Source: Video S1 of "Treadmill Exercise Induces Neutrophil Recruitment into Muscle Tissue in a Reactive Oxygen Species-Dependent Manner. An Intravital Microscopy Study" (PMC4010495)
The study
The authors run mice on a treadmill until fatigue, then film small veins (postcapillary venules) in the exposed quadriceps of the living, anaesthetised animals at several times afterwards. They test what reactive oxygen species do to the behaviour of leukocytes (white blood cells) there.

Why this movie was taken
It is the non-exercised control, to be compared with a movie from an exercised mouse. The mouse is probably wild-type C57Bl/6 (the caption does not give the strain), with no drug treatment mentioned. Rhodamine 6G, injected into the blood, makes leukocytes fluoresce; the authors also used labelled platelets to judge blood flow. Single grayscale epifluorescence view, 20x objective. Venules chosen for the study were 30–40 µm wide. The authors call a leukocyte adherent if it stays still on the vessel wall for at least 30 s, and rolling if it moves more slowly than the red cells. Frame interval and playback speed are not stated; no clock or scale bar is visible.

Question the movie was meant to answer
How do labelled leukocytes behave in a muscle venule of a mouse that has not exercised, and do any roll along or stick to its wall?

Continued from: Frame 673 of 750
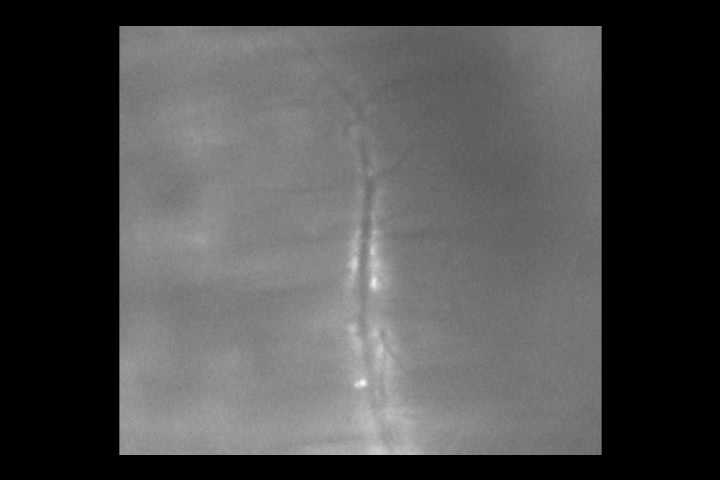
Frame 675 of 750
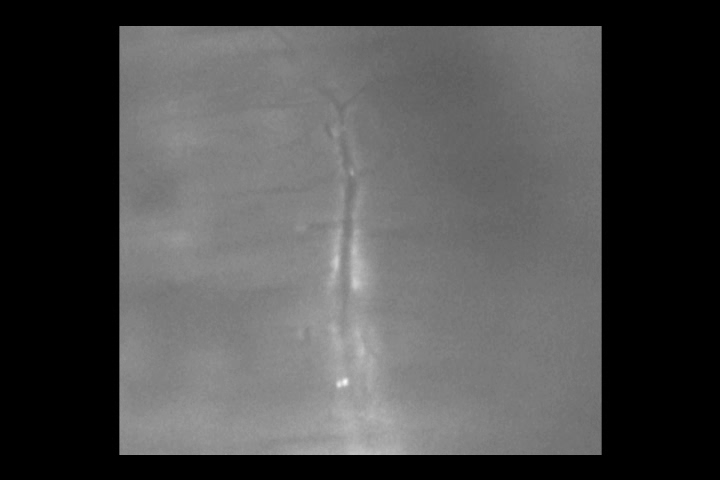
The leukocyte at the side-vessel junction is still held. It is sharp again at the same edge of the lumen as the muscle springs back by about twice the lumen's width, which confirms that its fading at frame 673 was a focus change. A rolling cell would have moved on, so this is probably a leukocyte held since about frame 641, perhaps by integrins. About 35 frames cannot establish 30 s of adhesion without a known frame interval.

The leukocyte from the capillary edges a little farther along the flank toward the lumen, apparently still entering. In the muscle beside the venule, a faint spot lies on a fine dark line reaching the flank and is closer to the venule than the blurred cell was at 671, so it is probably that second leukocyte coming up the other capillary tributary.

The two-lobed body and brightest flank spot return together with their spacing nearly kept. The lobes separate while the flank beads soften, the familiar depth change, so there is no sign of rolling or crawling.

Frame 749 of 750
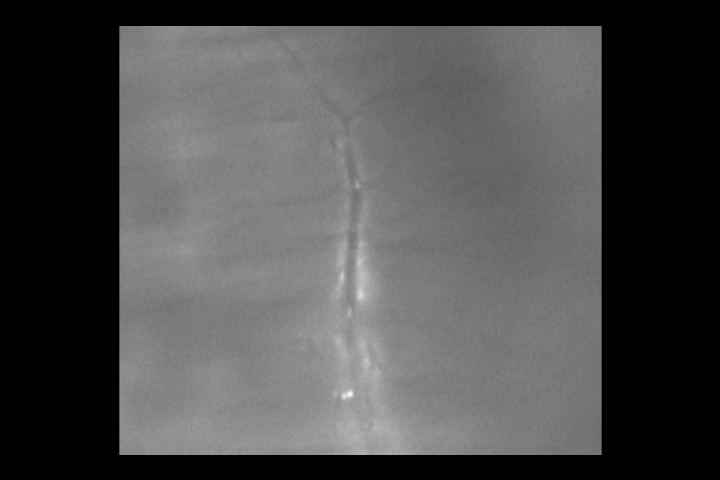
The unexercised venule supports slow leukocyte rolling. The first capillary leukocyte slips into the lumen at 679–681, is swept about two lumen widths downstream by 683, and is then caught. It creeps away from the fork by nearly three lumen widths by 749, slowing after about 705. Other labelled cells in this lumen go some fifteen to twenty times faster, so transient selectin bonds probably brake it; red-cell speed still isn't visible.

The second capillary leukocyte enters by 693, runs downstream and is gone by 711, apparently overtaking the first while the picture is frozen at 699–703; a switch between them there isn't excluded. Two more cells run down the longer branch to the fork at 717–729.

The junction leukocyte has stayed put for over 100 frames, so it is probably adherent, with 30 s still unproven. A faint cell also approaches the fixed two-lobed body from 687, moving against the venule's drainage, and rests beside it from about 743. It probably travels in a separate small vessel, so the body may be leukocytes lodged there, not adherent in the venule. Baseline is therefore sparse rolling with rare arrest.

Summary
A postcapillary venule drains capillaries in resting quadriceps. In other venules, endothelial selectins slow passing leukocytes into rolling, and activated integrins stop them. For most of this movie the endothelium kept no arriving cell: labelled leukocytes ran down the longer branch to the fork (for example 139–143, 187–193, 269–275, 389–393, 545–549) or entered from capillary tributaries (about 9, 21 and 195) and were swept away from the fork, toward the two-lobed body.

Late events were richer. A leukocyte entered near the fork (617–625), slowed along the lumen and stopped at a side-vessel junction by about 641, staying until 749. Another crossed the muscle in a capillary (645–669), entered the lumen by 681–683 and then crept downstream until 749. A third entered by 693 and was swept on.

The two-lobed body and the brightest flank spot kept their spacing from frame 1 to 749, while the muscle shifted about every 15 frames, probably with breathing. The body could be two leukocytes or a platelet clump, and probably lies outside the venule's lumen.

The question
Labelled leukocytes mostly pass singly without stopping. One very probably rolls: from 683 to 749 it covers nearly three lumen widths, some fifteen to twenty times slower than labelled cells passing through the same lumen, although red-cell speed, needed for the authors' definition, isn't visible and a switch with another cell around 699–705 isn't excluded. One is seen to arrive, slow and stop (631–641) and stays for over 100 frames, but the frame interval is unknown, so 30 s adhesion is unproven. Fainter, slower bodies (about 80–111, 227–257, 457–477) might also roll, out of focus. The two-lobed body is fixed throughout, but a faint cell reaching it late (687–749) moves against the venule's drainage, suggesting a separate small vessel. Baseline is therefore sparse rolling and rare arrest. The exercised mouse's companion movie shows many more bright cells in a wider vessel; one venule each cannot show how exercise changes the response.

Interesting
1. Both retained cells were caught soon after entering from a small vessel (641 and 683), and the first stopped at a junction. Adhesion is known to be greatest near capillary–venule transitions, where red-cell collisions press leukocytes to the wall (PMC6008471). Confidence is high that they slowed, low on the cause. Map arrests against junctions, measure flow, and block selectins or ICAM-1.

2. A faint cell came to rest beside the two-lobed body (743–749). Stiff leukocytes may be lodged in a small vessel there, which would be mechanical plugging, not adhesion to venular endothelium. Confidence is low, because the vessel is barely visible. Test with labelled plasma and confocal depth.

3. Clear leukocyte retention appears only after about 630. Chance is a sufficient explanation, but surgery alone mobilises P-selectin and causes rolling in exposed mouse cremaster muscle (PMC4396399), and light-excited rhodamine 6G could add reactive oxygen species. Either would affect this control. Confidence is low. Compare longer recordings at different light doses, antibody-labelled leukocytes without the dye, and antioxidant treatment.

